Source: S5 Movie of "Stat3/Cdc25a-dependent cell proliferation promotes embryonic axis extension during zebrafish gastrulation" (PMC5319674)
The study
The authors made zebrafish stat3 mutants with TALENs and examined what the transcription factor Stat3 does in early development, including cell division, cell polarity and gastrulation movements. Stat3 comes both from the mother, stored in the egg, and from the embryo's own genome.

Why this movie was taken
It shows cleavage divisions before the mid-blastula transition (MBT), a period that depends on maternally supplied RNA and protein. The embryo is MZstat3, with neither maternal nor zygotic stat3 function; a separate movie shows a wild-type embryo. The embryo was injected with H2B-RFP RNA at the one-cell stage, so the bright signal (greyscale) marks nuclei and chromosomes. Single panel, animal view, 10x spinning disk confocal, 28.5°C. Each frame is a projection of a z stack covering 200 µm. The caption gives Cycles 5 to 9 (Cycle 5 is 16 to 32 cells; Cycle 9 is 256 to 512). The methods give 1–2 min between stacks; the exact interval for this file is not stated. No clock or scale bar is visible in the frames supplied.

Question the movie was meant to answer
What are the timing and pattern of pre-MBT cell divisions in an embryo without stat3 function, compared with wild type?

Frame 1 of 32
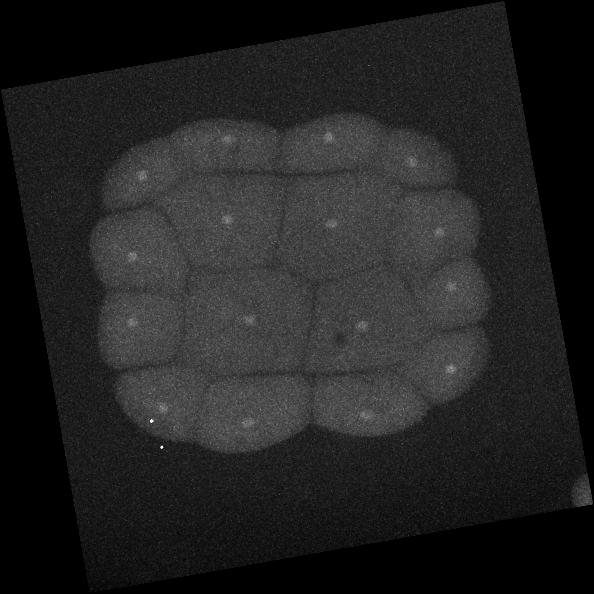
This is the blastodisc of an MZstat3 zebrafish embryo, seen from the animal pole: a cap of blastomeres on a large yolk cell. In zebrafish, early cleavage cycles alternate rapidly between DNA synthesis and mitosis, roughly every 15 minutes at 28.5°C, with almost no gap phases, growth or transcription. Maternal cyclins, Cdk1 and its regulators, histones and tubulin drive these cycles, so each division partitions existing cytoplasm into smaller cells. Removing both maternal and zygotic Stat3 asks whether this maternally run clock, and the spatial pattern of cleavage, need Stat3; the answer depends on comparison with the wild-type movie.

The embryo is now at the 16-cell stage: I count sixteen H2B-RFP spots, one per blastomere, in the usual four-by-four array of four inner cells ringed by twelve marginal ones. The first four cleavages have therefore produced the normal cell number and layout, although one frame cannot reveal their timing. Each cell holds a single compact chromatin mass, so none has visibly separated its chromosomes for Cycle 5; whether they are in interphase or early mitosis is not resolvable. The nuclei stand only slightly above the cytoplasm, probably because little H2B-RFP has yet been translated, matured and loaded onto chromatin.

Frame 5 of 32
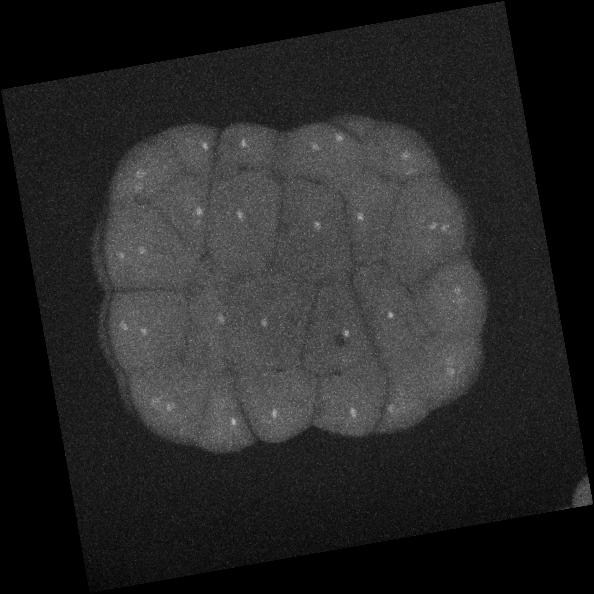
The MZstat3 blastomeres pass through the Cycle 5 mitosis almost together and begin cytokinesis. H2B-RFP first tightens into short bars, probably metaphase plates seen edge-on, then splits into paired chromatin masses in nearly every cell within one sampling interval. This points to near-simultaneous loss of sister-chromatid cohesion, presumably driven by maternal APC/C. The compact masses noted earlier were therefore probably already close to, or in, early mitosis.

The four inner cells and the middle cells along two opposite margins separate their chromatids along nearly parallel axes, and new furrows now run between several sister pairs, roughly perpendicular to those axes. Midzone and astral microtubules probably position these furrows. Cells along the other two margins have closer chromatin pairs and no clear furrow between them, so they may lag slightly, or their spindles may tilt in depth, which the projection would shorten. Chromosome segregation and early furrowing thus proceed without Stat3; any timing difference still needs the wild-type comparison.

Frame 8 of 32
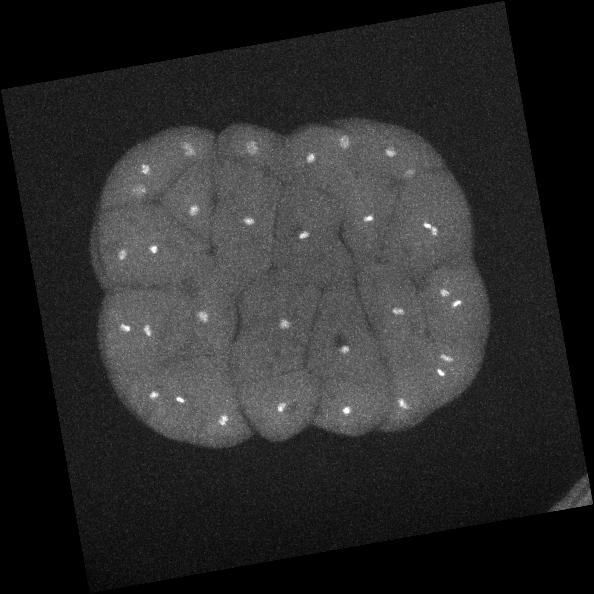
The MZstat3 blastomeres complete one very short interphase and enter the Cycle 6 mitosis. The separated chromatids first swell into larger, dimmer, rounder masses as nuclei reform and presumably replicate DNA. H2B-RFP then tightens into bright compact bodies, many of them short bars, as expected from Cdk1-driven condensation and alignment. I count 32 chromatin masses, so Cycle 5 gave every cell two daughters' worth of chromatin.

Several bars in the inner region lie roughly parallel to the previous division axis. If they are edge-on plates, their spindles will divide perpendicular to the last division, along the cells' long axis. Rounder masses may be face-on plates or earlier mitosis. A few nuclei near two corners and along one margin are still diffuse, suggesting slight asynchrony.

The closely paired marginal nuclei condense alongside the rest, which weakens the idea that they lag and favours sisters separated in depth. Rapid nuclear cycling thus continues without Stat3.

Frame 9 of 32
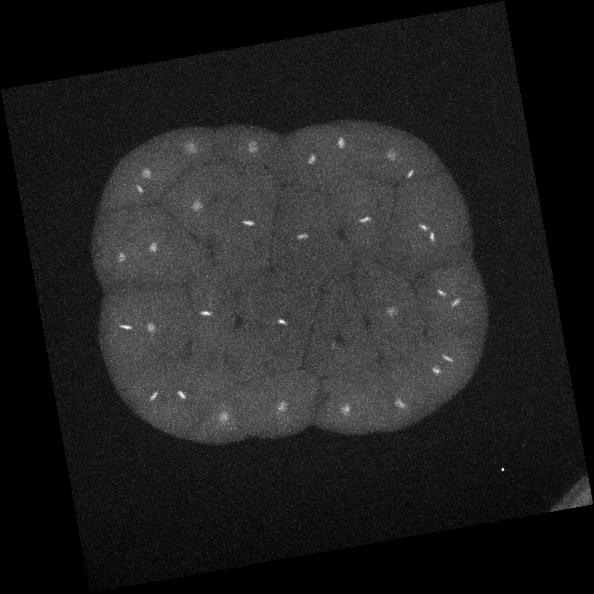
The MZstat3 blastomeres now bring the Cycle 6 mitosis to about metaphase. More than half of the 32 chromatin masses have sharpened into thin bars, as expected when kinetochore microtubules gather chromosomes at the spindle equator. I see no new sister pairs, so most cells have probably not yet reached visible anaphase. Two nuclei that were diffuse near the corners at either end of one margin are now bars, so they lagged only briefly.

Several other masses, including some along the opposite margin, change from compact to broader. The whole image, background included, is also about a fifth darker from this frame, so only their breadth, not their dimness, is informative. Since their neighbours are advancing, these are probably plates turned face-on, although anaphase along depth could look similar. Their spindles would then point along the animal–vegetal axis. In wild-type zebrafish the sixth cleavage is typically horizontal, stacking blastomeres in two layers; this embryo may be mixing such divisions with in-plane ones.

The margin also smooths and several furrows fade, probably because the blastomeres flatten against one another as cortical tension relaxes.

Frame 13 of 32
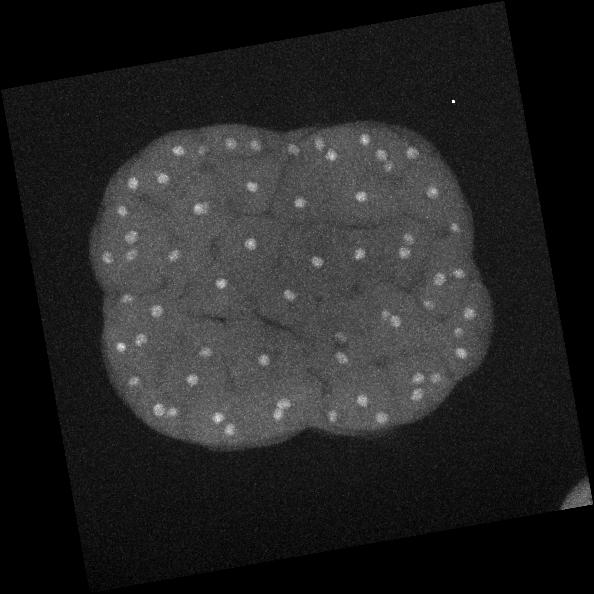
The MZstat3 blastomeres complete the Cycle 6 mitosis and return to interphase, approaching 64 cells. Nearly all plates part within one sampling interval, so anaphase onset stays closely synchronous. In the inner cells, chromatids move perpendicular to the earlier bars, confirming that these were edge-on metaphase plates. Several broad, dim masses instead become closely spaced or overlapping pairs, often one brighter than the other. This supports spindles tilted in depth, so the embryo probably combines in-plane and oblique or horizontal divisions; two-layer stacking remains unproven in a projection.

The margin briefly bulges during cytokinesis, then smooths, while new furrows run between inner sister rows. Cortical contraction probably followed by relaxation and cell adhesion explains this.

The small daughter chromatin masses then swell into round nuclei, as expected when envelopes reform, chromatin decondenses and DNA replication begins. I count about 60, close to the expected 64; overlap or depth may hide the rest. I see no obvious lagging chromatin, so accurate segregation appears to continue without Stat3.

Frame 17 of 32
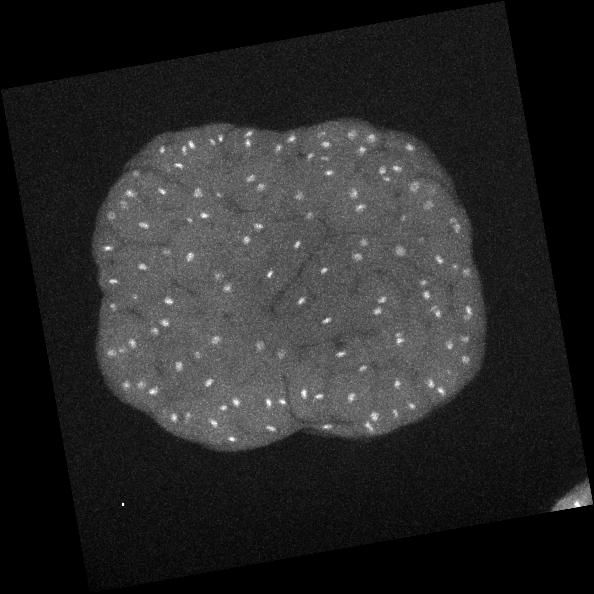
The MZstat3 blastomeres complete chromosome segregation in the Cycle 7 mitosis, the step from 64 to 128 cells, and are now in late mitosis and cytokinesis. H2B-RFP-marked chromatin condenses and lines up into plates, then separates everywhere. I count roughly 115 compact masses; overlap or depth may hide the rest. The masses are starting to round and dim, probably as envelopes reform.

The mitosis is less simultaneous than in Cycle 6. Several nuclei at the outer edge are still broad when the central ones have all condensed. Cells mostly one row inside the margin, on two opposite sides, then show paired chromatids first, while many central and edge cells still hold plates; the rest follow within one sampling interval. Local differences in Cdk1 or APC/C activity could cause this, although deeper cells are also imaged at a different moment within each stack.

In the centre, two neighbouring cells separate their chromatids perpendicular to their plates, and a long new furrow cuts between both sister pairs along the former plate plane, consistent with spindle-guided furrowing. Elsewhere, broad masses again yield unequally bright pairs, suggesting tilted spindles. Rapid cleavage thus continues without Stat3.

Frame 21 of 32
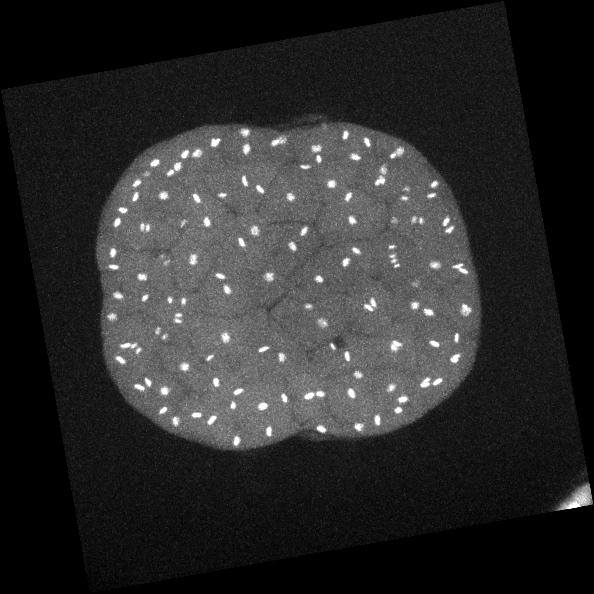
The MZstat3 blastomeres pass through another brief interphase and reach metaphase of the Cycle 8 mitosis, the step from 128 to 256 cells. The Cycle 7 daughter chromatids swell into round nuclei, presumably replicate, then condense into bright bars. Metaphase recurs six sampling intervals after that of Cycle 7, the same spacing as between the earlier metaphases, so the maternal cycle shows no obvious slowing. The stronger chromatin signal suggests that more H2B-RFP has been translated and loaded.

Synchrony is looser, but the order resembles Cycle 7. Many cells between centre and margin condense first, while most of the outer edge and several central nuclei remain broad. The edge then catches up as some of the intermediate cells, a few of them dim and probably deep, enter anaphase with closely paired parallel bars. A recurring order suggests that daughters inherit the cycle phase of their mothers, although I have not followed lineages. In wild-type zebrafish, mitoses form spatially ordered pseudo-waves in cycles 8 and 9 (PMC13680386); the late edge fits an outward spread, but the lagging central nuclei do not, although face-on plates or imaging depth could blur the order.

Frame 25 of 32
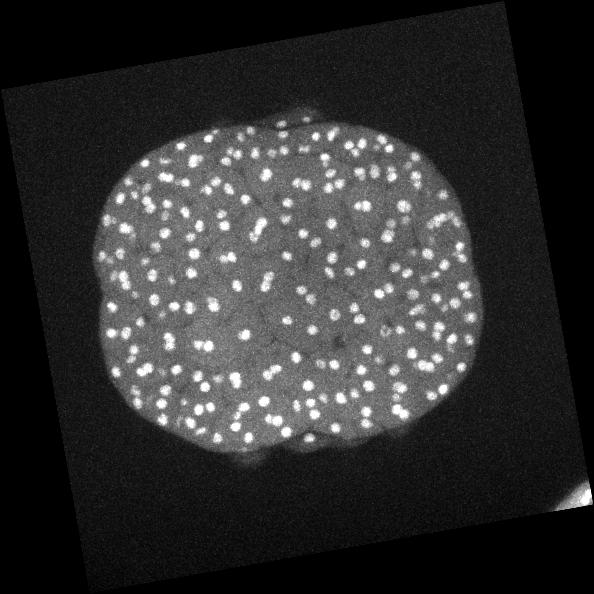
The MZstat3 blastomeres complete the Cycle 8 mitosis and rebuild interphase nuclei, approaching 256 cells. Although they entered mitosis unevenly, almost all plates, including the lagging central ones, give way to small daughter masses within one sampling interval. The earlier spread was therefore a short phase difference, and Stat3 is not needed to keep the maternal clocks roughly aligned.

H2B-RFP masses then enlarge into round, often lumpy nuclei. In zebrafish cleavage, separately enclosed chromosomes (karyomeres) fuse into one nucleus; that probably explains the lumps, while decondensation and histone import enlarge the nuclei. Replication is presumably under way, but H2B does not report it.

I see roughly 200 nuclei. Dim ones among or overlapping bright ones suggest a deeper layer, and may account for the shortfall from 256. Faint cytoplasm bulges beyond two opposite margins. Nuclei become visible in these bulges just after the Cycle 8 anaphase, so they are probably daughters of this division: two on one side and one on the other. The bulges are probably marginal blastomeres spreading or rounding at the yolk edge. I see no clear chromatin bridges, though this resolution could miss small errors.

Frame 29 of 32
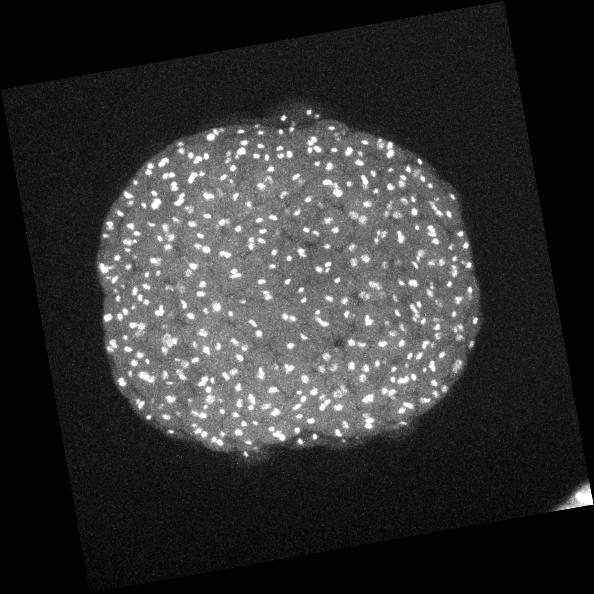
The MZstat3 blastomeres pass through the Cycle 9 mitosis, the step from 256 to 512 cells, with looser synchrony than before. Their nuclei swell and round up, then a few scattered cells condense first. Most central cells form plates next, while a stretch of the margin still holds broad, round nuclei. That stretch condenses as other cells, mostly well inside the margin, already show paired chromatids. This comes closer than Cycle 8 to an outward mitotic wave, though a lopsided one; small differences in local Cdk1 phase, probably less shared as cytoplasm is partitioned, could explain it.

Most chromatin is now small, separated daughter masses, several hundred in all, with some dimmer and broader, probably early dividers reforming nuclei. Overlap prevents an exact count. The nuclei in the marginal bulges condense too, so they remain in the shared cycle.

Plates return about six sampling intervals after Cycle 8, but slightly late. One interval earlier only about a quarter of nuclei were compact, against more than half at the same point in each of the three previous cycles, and chromatid separation now spreads over two intervals instead of one. This hints that interphase has lengthened by a fraction of an interval. Wild-type pre-MBT cycles also lengthen gradually, through a longer S phase (PMC6370886), so the delay need not reflect loss of Stat3.

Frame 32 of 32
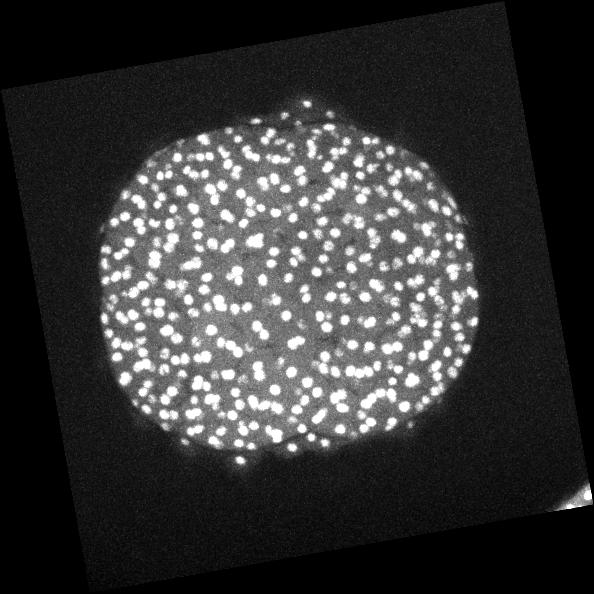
The MZstat3 blastomeres finish the Cycle 9 mitosis and rebuild interphase nuclei, approaching 512 cells. Their small, compact chromatin masses swell steadily into larger, smoother, round nuclei, probably as karyomeres fuse and nuclei import histones, including H2B-RFP, and decondense their chromatin. Many sisters still sit close together, and dimmer nuclei between bright ones fit a deeper layer, so overlap prevents a full count.

Re-entry into interphase is slightly staggered: cells near the margin, especially beside one bulge, keep smaller masses while nuclei elsewhere are already round, then most enlarge too. Phase differences thus persist without breaking the shared cycle.

No nucleus clearly condenses for Cycle 10, although five intervals after metaphase most nuclei had already condensed in Cycles 6 to 8. Interphase is therefore probably lengthening slightly as the MBT nears, but the movie stops before showing how far. Full cycles have spanned six sampling intervals, stretching slightly at Cycle 9. In the companion wild-type movie metaphases fall about five, five and six frames apart, so this embryo takes more frames per cycle; without a stated interval for either file, that is a hint of slower cleavage and not a measured delay.

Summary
In the early zebrafish embryo, maternal supplies drive rapid cleavage: chromosomes condense, separate and re-form nuclei with little growth between divisions. This MZstat3 embryo starts with 16 cells in the normal four-by-four array (frame 1). H2B-RFP shows Cycle 5 plates at frame 3, segregation by frames 4 to 5 and 32 chromatin masses by frame 8. Cycle 6 reaches metaphase around frame 9 and interphase by frame 13. Cycle 7 forms plates at frame 15 and segregates by frame 17, Cycle 8 is in metaphase at frame 21 and interphase by frame 25, and Cycle 9 forms plates around frames 27 to 28 and is mostly past anaphase by frame 29. By frame 32, nuclei approaching 512 have re-formed. Cycles last six sampling intervals through Cycle 8 and slightly longer at Cycle 9; with the file's interval unstated, I cannot convert this to minutes. Blastomeres become smaller while the blastodisc's area, seen from above, falls only by roughly 6%, as expected for cleavage. Early mitoses are nearly simultaneous, then become locally staggered. The rising chromatin signal probably reflects accumulating H2B-RFP.

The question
The movie answers the question partly. Without Stat3 function, blastomeres complete Cycles 5 to 9, with chromatin counts consistent with doubling (frames 1, 8, 17, 25 and 32). Metaphase recurs every six intervals through Cycle 8. Cycle 9 comes a fraction of an interval late: about a quarter of nuclei are compact at frame 26, against more than half at the matching frames 8, 14 and 20. Gradual lengthening also occurs in wild-type pre-MBT cycles (PMC6370886). Divisions are close to synchronous through Cycle 6, loosen in Cycle 7, and are spatially staggered in Cycles 8 and 9. Stat3 is therefore not required for these cleavages to occur.

The companion wild-type embryo follows the same sequence, also starting from about 16 cells, but its metaphases from Cycle 6 to Cycle 9 fall at frames 6, 11, 16 and 22. That is about 16 frames for three cycles, against about 18 or slightly more here. If both files use the same interval, the mutant cycles are roughly 15% longer; the interval is stated for neither file, and this is one embryo of each, so slower cleavage is suggested, not shown. The wild-type embryo also mixes plates and separating chromatids late on, but its uneven label prevents a fair comparison of synchrony.

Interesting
1. Mitotic order is uneven and partly repeats. Cells between centre and margin lead anaphase in both Cycles 7 and 8 (frames 15 and 21), while outer-edge nuclei condense late; in Cycle 9 one stretch of margin lags. Daughters may inherit Cdk1 phase as cytoplasm is partitioned. I am fairly sure of the stagger, less of its cause. Tracking lineages in 3D in both genotypes with a Cdk1 sensor would test it.

2. Close or unequally bright sister pairs appear from Cycle 5, mainly at the margin, then inside. Spindles may tilt in depth, mixing in-plane with layer-forming divisions. I am moderately sure, because projection hides depth. Imaging microtubules and membranes in unprojected stacks would show spindle angles.

3. Small cytoplasmic bulges at two opposite margins gain visible nuclei just after the Cycle 8 anaphase (frame 23) and hold more by frame 32. I saw no comparable nucleated fringe in the dimmer wild-type movie, only a bulging marginal cell. They could be marginal blastomeres at the yolk edge, some of which in wild type later collapse to form the yolk syncytial layer (PMC2873407), or cells displaced by mounting. The bulges are clear; their identity is a guess. A membrane marker, yolk-injected dextran and unconstrained mounting could distinguish these.

